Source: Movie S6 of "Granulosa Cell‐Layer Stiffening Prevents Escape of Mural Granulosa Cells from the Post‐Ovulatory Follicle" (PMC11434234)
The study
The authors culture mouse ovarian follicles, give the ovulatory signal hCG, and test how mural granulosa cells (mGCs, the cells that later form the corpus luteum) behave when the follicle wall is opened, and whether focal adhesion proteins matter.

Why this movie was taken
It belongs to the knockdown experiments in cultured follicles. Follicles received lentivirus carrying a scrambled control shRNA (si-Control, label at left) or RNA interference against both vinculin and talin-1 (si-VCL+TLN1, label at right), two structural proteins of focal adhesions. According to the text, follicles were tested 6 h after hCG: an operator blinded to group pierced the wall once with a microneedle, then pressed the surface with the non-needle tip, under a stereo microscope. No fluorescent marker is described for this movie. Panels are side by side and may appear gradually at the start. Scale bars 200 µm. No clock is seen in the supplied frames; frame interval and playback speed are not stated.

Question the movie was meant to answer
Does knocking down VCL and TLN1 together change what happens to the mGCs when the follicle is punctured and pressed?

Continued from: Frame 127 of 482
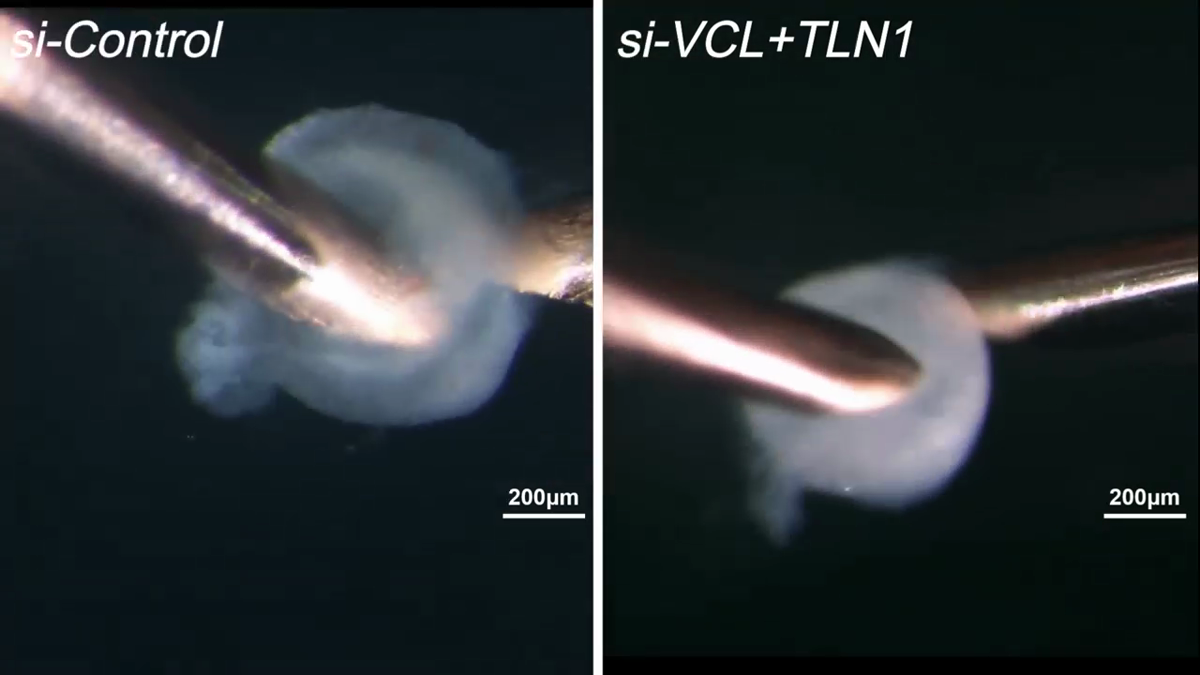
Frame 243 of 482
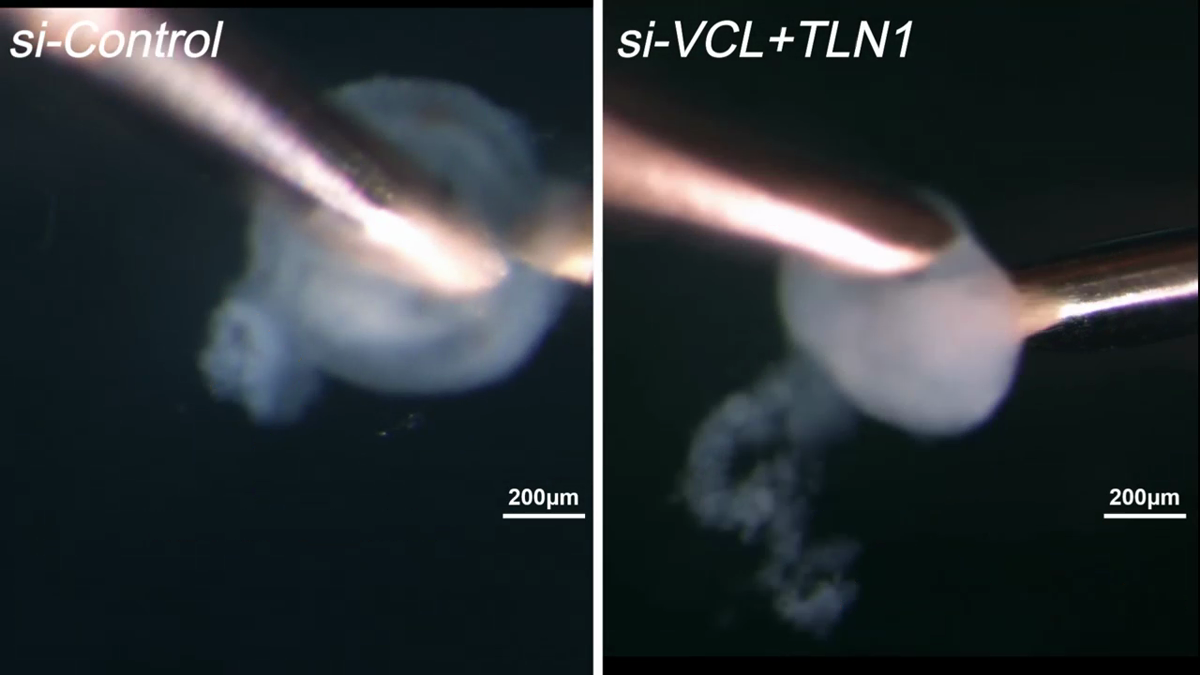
The knockdown follicle now loses much more of its granulosa than the control. Under continued pressing its strand lengthens and pauses; then a second surge pushes out a smooth, rounded body about 0.18 mm wide with many more clumps. They leave a loose, curling train spanning about 0.6 mm. The rounded body could be the cumulus–oocyte complex, whose hyaluronan matrix normally builds up by 6 h after hCG (PMC11567896), or a rounded granulosa clump; no oocyte is visible. The control's mass stays compact, about 0.3 mm across and close to its opening. The authors outline both masses as released mGCs, though no marker confirms this.

Weaker integrin–actin anchorage would let antral fluid and pressure strip mGCs more easily. The crumbling texture suggests poor cohesion too; in other cells vinculin is recruited to loaded cadherin junctions and adjusts their strength (PMC4661603), so cell–cell adhesion may be affected. The knockdown body remains rounded and pale, so its wall and probably many mGCs stay behind.

The train stops growing while the tool still rests on the follicle, before playback is held for the outlining; the pressure or the loosened tissue may have been spent. The control's tool was lifted and reapplied meanwhile, so unequal force or opening size could still contribute in this single pair.

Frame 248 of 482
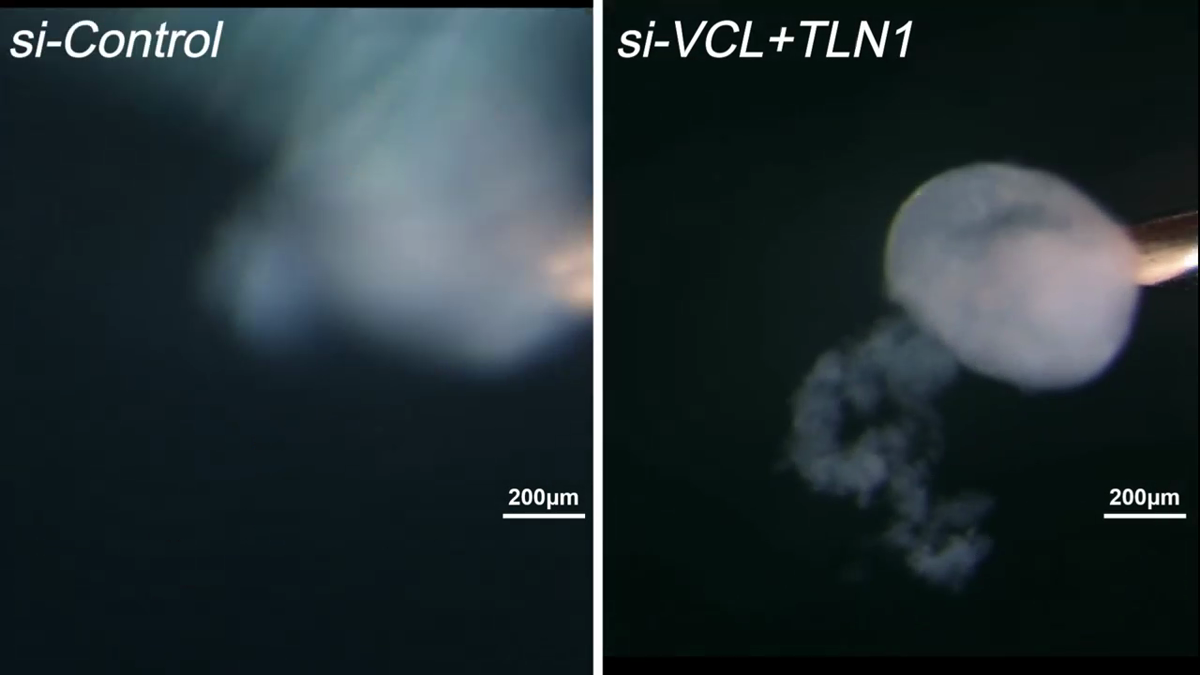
The knockdown follicle neither sheds more mGCs nor draws any back as the pressing tool lifts off. Its release had already levelled off with the tool still in place, so the lift is not what ended it, but the cells clearly do not go on leaving by themselves. The body returns to a smooth oval about 0.6 mm long, so the theca and basement membrane still recoil. A dark crease persists near where the tool pressed, perhaps a fold of wall over an antrum that has lost some fluid.

The released train does not visibly lengthen. It stays beside the wall and shifts with the follicle and needle while keeping its curl. Movement of the whole field would look the same, so this does not test how firmly the clumps are tied to each other or to the wall. The smooth rounded body still lies where the train meets the wall.

The control's compact mass also stays beside its follicle as the tool withdraws, with no new plume seen, but defocus prevents judging small losses.

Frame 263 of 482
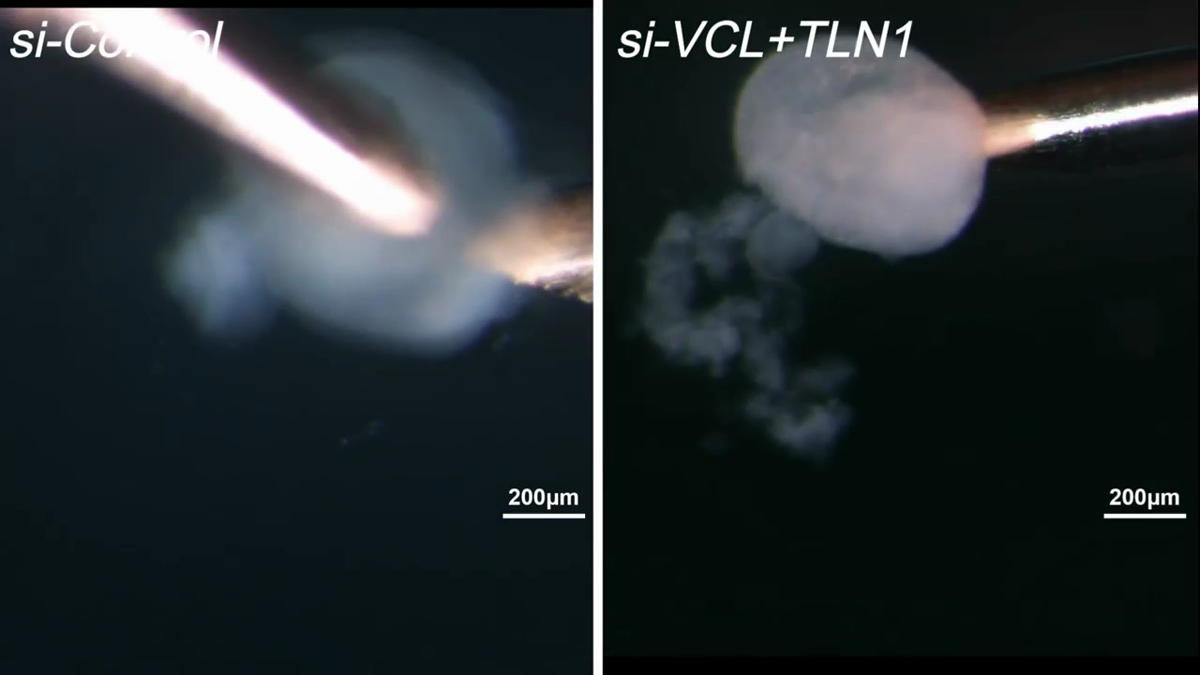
The control follicle keeps its mGC layers as a pressing tool returns, and its released mass does not grow. When the tool is away, a thick pale wall rings a darker centre, probably mGCs and theca around an antrum that still holds fluid, while the grainy mass stays about 0.3 mm across at the opening. The tool then crosses the body and appears to indent it, though defocus leaves the contact force uncertain. This fits mGCs anchored through intact talin and vinculin, but a small or plugged opening could also limit loss.

The knockdown follicle, not being pressed, sheds nothing further, so its mGCs do not keep leaving without an applied force. Its train shifts with the body and needle without bending, as a moving field or dish would produce. The smooth round body about 0.18 mm wide that came out with the clumps is now sharper where the train meets the wall. It keeps its rounded outline, as a cumulus–oocyte complex held in its matrix or a rounded granulosa clump would.

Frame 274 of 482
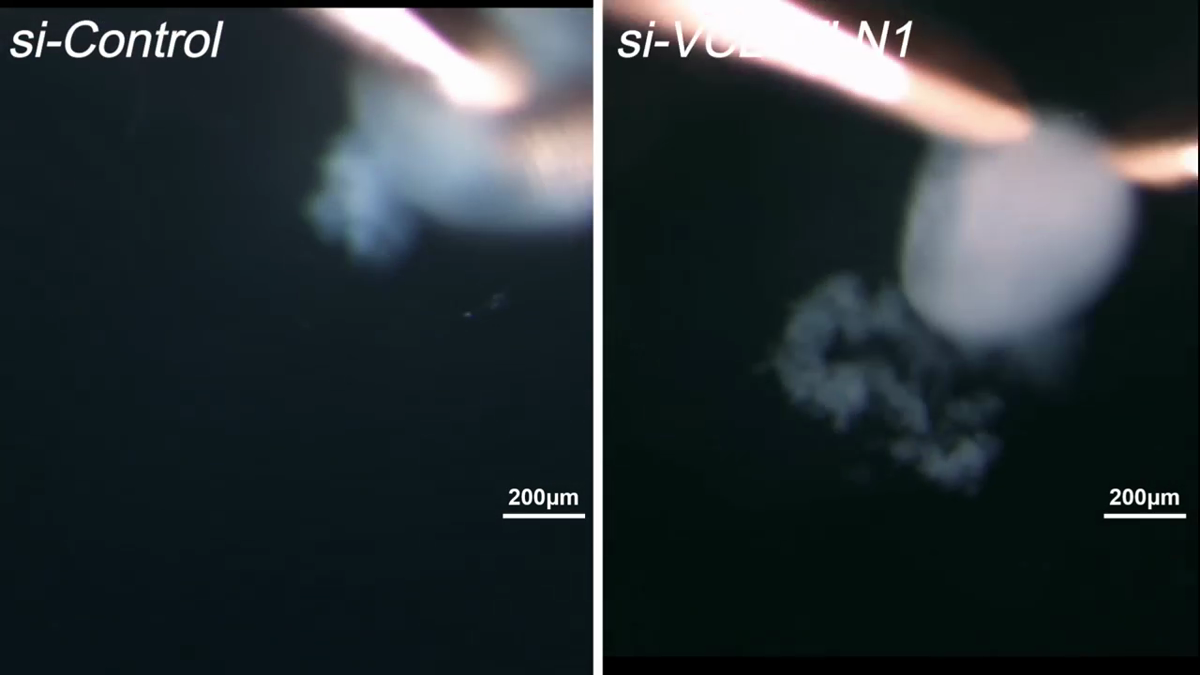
The control follicle's released mGC mass is held to it firmly enough to be towed. As the tools lift the follicle, the mass moves with it by about 0.15 mm past nearby specks that stay still, so this movement is not just the field shifting. The lobed mass stays about 0.3 mm long with no shed trail, as expected if its cells are still joined by junctions or matrix and continuous with tissue at the opening. Defocus and partial loss of the body from view prevent judging the wall layers.

The knockdown follicle is handled again: the tool returns beside the needle, and the body then shifts and looks rounder, probably because it turned. Its train of clumps follows and packs slightly closer, so it seems loosely tethered, but it does not clearly lengthen. The smooth round body is no longer discernible beside it. A faint haze now appears at the follicle's opposite lower margin; it could be that clump, brought round or seen out of focus, or newly expelled mGCs.

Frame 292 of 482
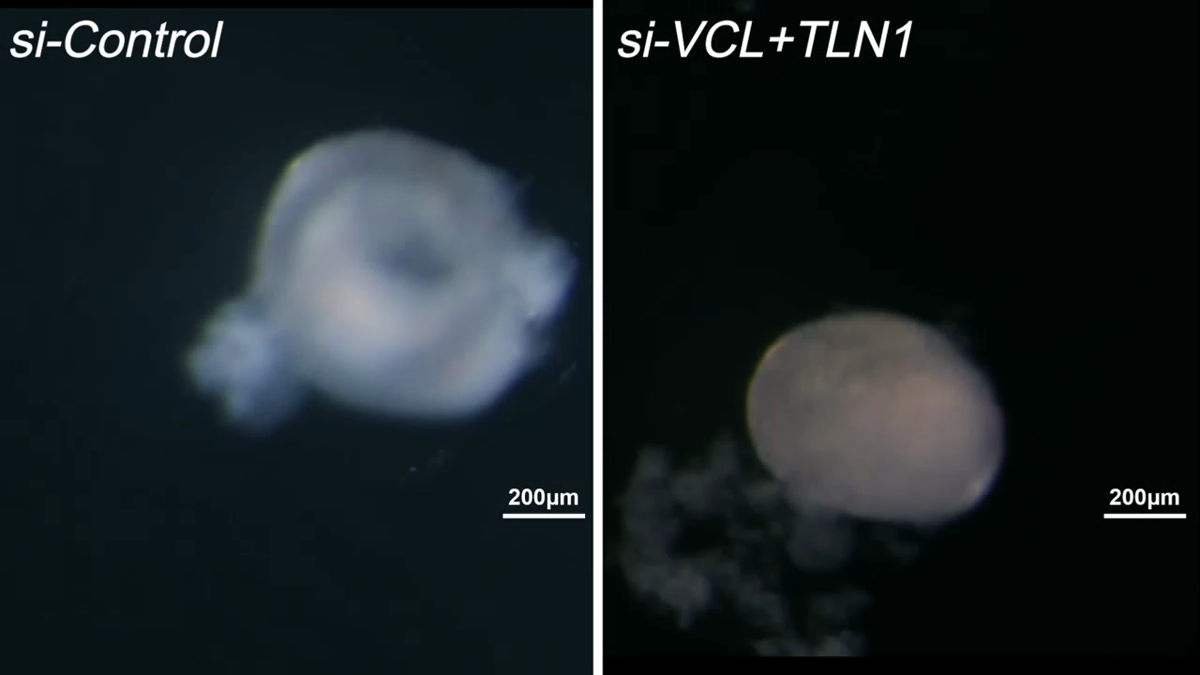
Both follicles are now free of the tools, and neither visibly sheds more mGCs, so the remaining cells do not leave by themselves here. The control keeps a thick, pale inner zone around a darker hollow, probably mGC layers around what remains of the antrum, as expected if intact talin and vinculin still anchor them. Its compact mass stays attached. A second ragged patch, about 0.2 mm across, is now exposed on the opposite margin, near where the holding needle had touched. It may be further extruded mGCs or wall torn by that needle, and because the tool and panel edge hid this side, it could have formed earlier. The control is therefore more disrupted than its first mass alone suggests.

The knockdown follicle becomes a smooth oval about 0.6 mm long after the tool rolls off it, so its outer wall still supports its shape. Its loose clumps remain the more extensive release, with the small rounded body again visible between them and the wall; the earlier haze was probably this body, not new mGCs. The knockdown follicle's dimming follows the illumination and cannot be read as granulosa loss, and the late displacement of both is largely field movement.

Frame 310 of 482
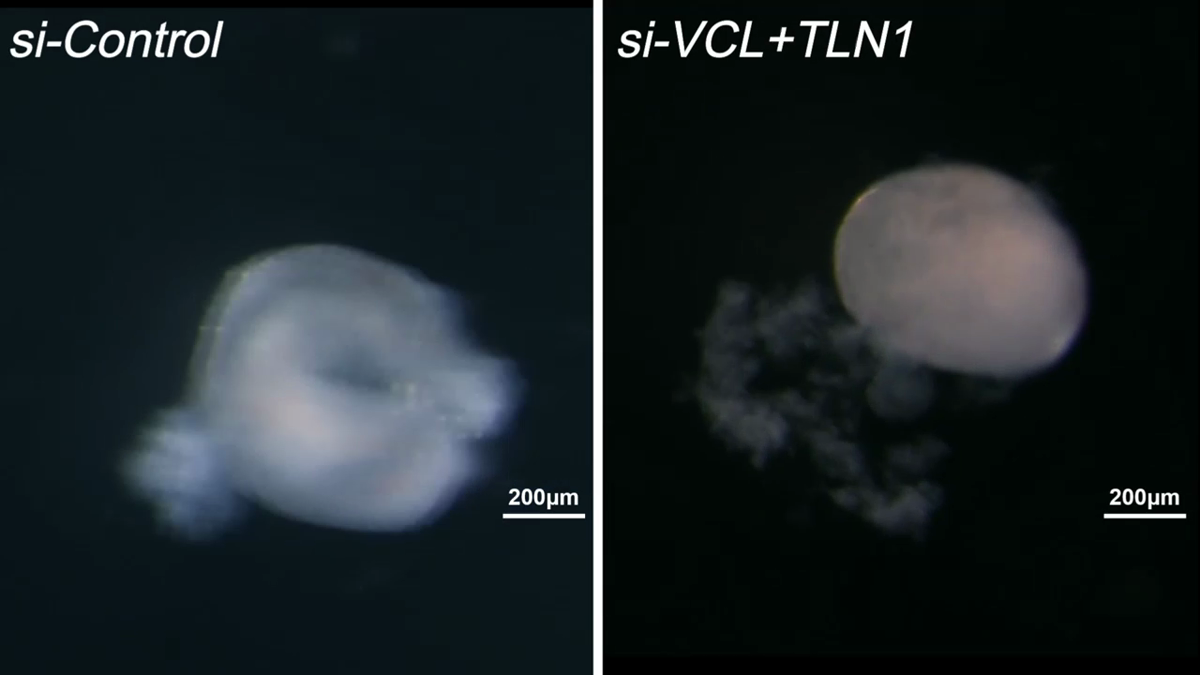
Neither follicle is losing more mGCs while it is left unpressed, so the released tissue seems to be at rest and not spreading by itself. In both, the tissue shifts and refocuses with its follicle, keeping its shape. This is field movement, with a brief hold, so it tests neither tethering nor recoil.

With the whole knockdown train in view, the mGC clumps cover about 0.6 by 0.6 mm and run nearly 1 mm along the curl. The gaps between clumps fit poor cohesion, though strands still link many of them. The smooth body against the wall, about 0.16 mm wide, is the size of a compact cumulus–oocyte complex, but shows no clear oocyte.

The control's compact masses remain at opposite margins. Its dark hollow now seems to reach toward the second patch, which could be mGC tissue at the mouth of a tear, while thick lining persists elsewhere. The control therefore loses some mGCs too, but less extensively.

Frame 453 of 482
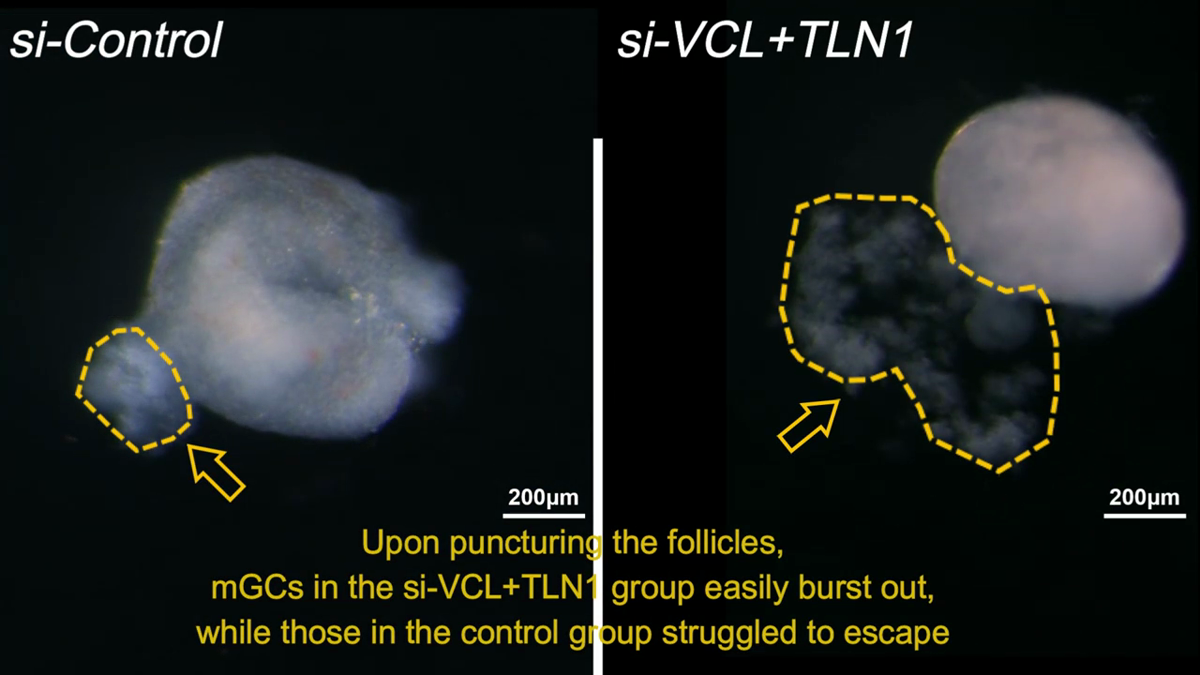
The mGCs' final distribution answers the question for this pair: after puncture and pressing, more tissue has left the knockdown follicle. The authors' outlines enclose about 0.3 mm of compact tissue in the control and about 0.65 by 0.65 mm of loose clumps in the knockdown. Gaps inflate the knockdown area, and its outline also takes in the smooth rounded body, which may not be mGCs, so it is not a cell count. This fits talin and vinculin helping mGCs resist being carried out by pressure and fluid. "Burst out" and "struggled to escape" are the authors' words; release here came during pressing, with no sign of active migration.

Sharper focus shows a grainy control surface, a narrow dark slit and a notch beside the second, unoutlined mass. The slit could be a fold or partly collapsed antrum, so how much mGC lining remains is uncertain. This control looks more disrupted than the smooth knockdown body, making a small opening a less likely reason for its lower loss. Playback is held, so the stillness shows nothing further about release.

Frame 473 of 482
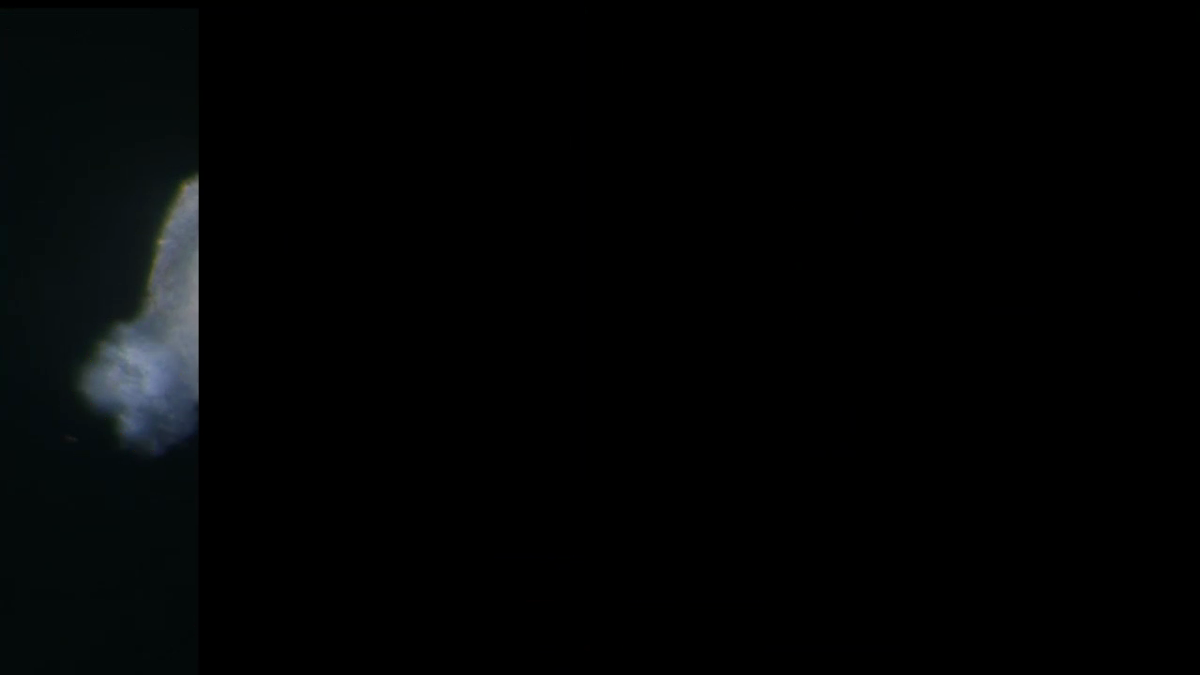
Neither follicle releases or takes back any mGCs here: the panels are being wiped away over held images, so the vanishing tissue is not a biological loss.

With its outline removed, the control's expelled mass is easier to read. It is lobed and cloudy, about 0.35 mm in its longest direction, so the outline slightly understated it. It meets the follicle margin without a visible gap, which fits mGCs still joined to one another and to tissue at the opening by junctions or matrix, although overlap in this flat view could hide a gap. The small correction does not alter the contrast with the knockdown's wider spread of loose clumps.

The pair therefore supports talin-1 and vinculin helping mGCs stay in place when the wall is opened and pressed. It cannot show whether grip on matrix, cohesion between cells or both failed, nor exclude unequal force; that needs replicate follicles and protein measurements.

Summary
In an antral follicle, mGCs line the inside of the wall, with basement membrane and theca outside and fluid within. Talin-1 and vinculin normally couple integrins to actin, so losing both should weaken mGC grip on matrix. No clock is shown, so times are frame numbers. Before obvious release (frames 93–119), both follicles were closed, rounded bodies that deformed under the tools and regained shape, showing that the wall contained the tissue despite knockdown. By frame 127 both had openings and pressing expelled tissue: a compact knobbly mass from the control and a thinner, ragged strand from the knockdown. The knockdown then released a second surge (about frames 137–141), in which a smooth rounded body and many clumps came out, forming a long, curling train. The train stopped growing by about frame 142 with the tool still in place, and neither release visibly grew once the tools left (frames 248–310). The knockdown body became a smooth oval. At frame 453 the control's outlined mass spanned about 0.3 mm and the knockdown's clumps about 0.65 by 0.65 mm. Later stillness and disappearance (frame 473) are editing.

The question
Yes, for this pair: after puncture and pressing, the knockdown follicle lost more mGC tissue, and in a looser form. Frame 127 shows both releasing, with the control's mass larger; frames 143, 243, 310 and 453 show the knockdown overtaking it and the final contrast. The paper's movies of vinculin-only and talin-1-only knockdown show the same direction. The movie answers only partly. It shows one follicle per group, piercing was hidden by the tools, and force and opening size were not measured; the control's tool was lifted and reapplied while the knockdown's stayed down. The control also exposed a second, unoutlined patch on the side of its holding needle, so its loss may be underestimated. Projected area is not a cell count, and no marker confirms mGC identity or knockdown. The result supports focal adhesions retaining mGCs, but does not prove the mechanism.

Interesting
1. The control's tissue stayed compact, while the knockdown's broke into linked clumps (frames 143, 274, 310). Cell–cell cohesion may also be weakened, since vinculin is recruited to loaded cadherin junctions in other cells (PMC4661603). Against a simple vinculin effect, the vinculin-only follicle in another movie gave out a cohesive rope, the talin-1-only follicle gave bulky lobes, and an unmanipulated follicle punctured before hCG gave loose clumps. The difference here is clear; the cause is uncertain. Stain cadherin and vinculin, and compare single knockdowns using dissociation assays.

2. Release came in two surges and levelled off while the tool still rested on the follicle (frames 121–151); lifting the tool neither restarted it nor drew tissue back, and the knockdown body became a smooth oval despite its opening (frames 243–292). The pressure may have been spent, the loose cells used up, or the opening plugged. I am confident about the levelling off, not about its reason. Apply controlled pressure with dye in the antrum, and measure leakage and pressure.

3. A smooth body about 0.16–0.18 mm wide came out of the knockdown follicle with the second surge (frame 137) and stayed between it and the clumps (frames 263, 292, 310), inside the authors' final mGC outline. It could be a cumulus–oocyte complex, which would mean the opening let out more than mGCs, or a rounded granulosa clump. Confidence in its identity is low, as no oocyte is visible. Stain for ZP3 and DNA, or section the follicle.

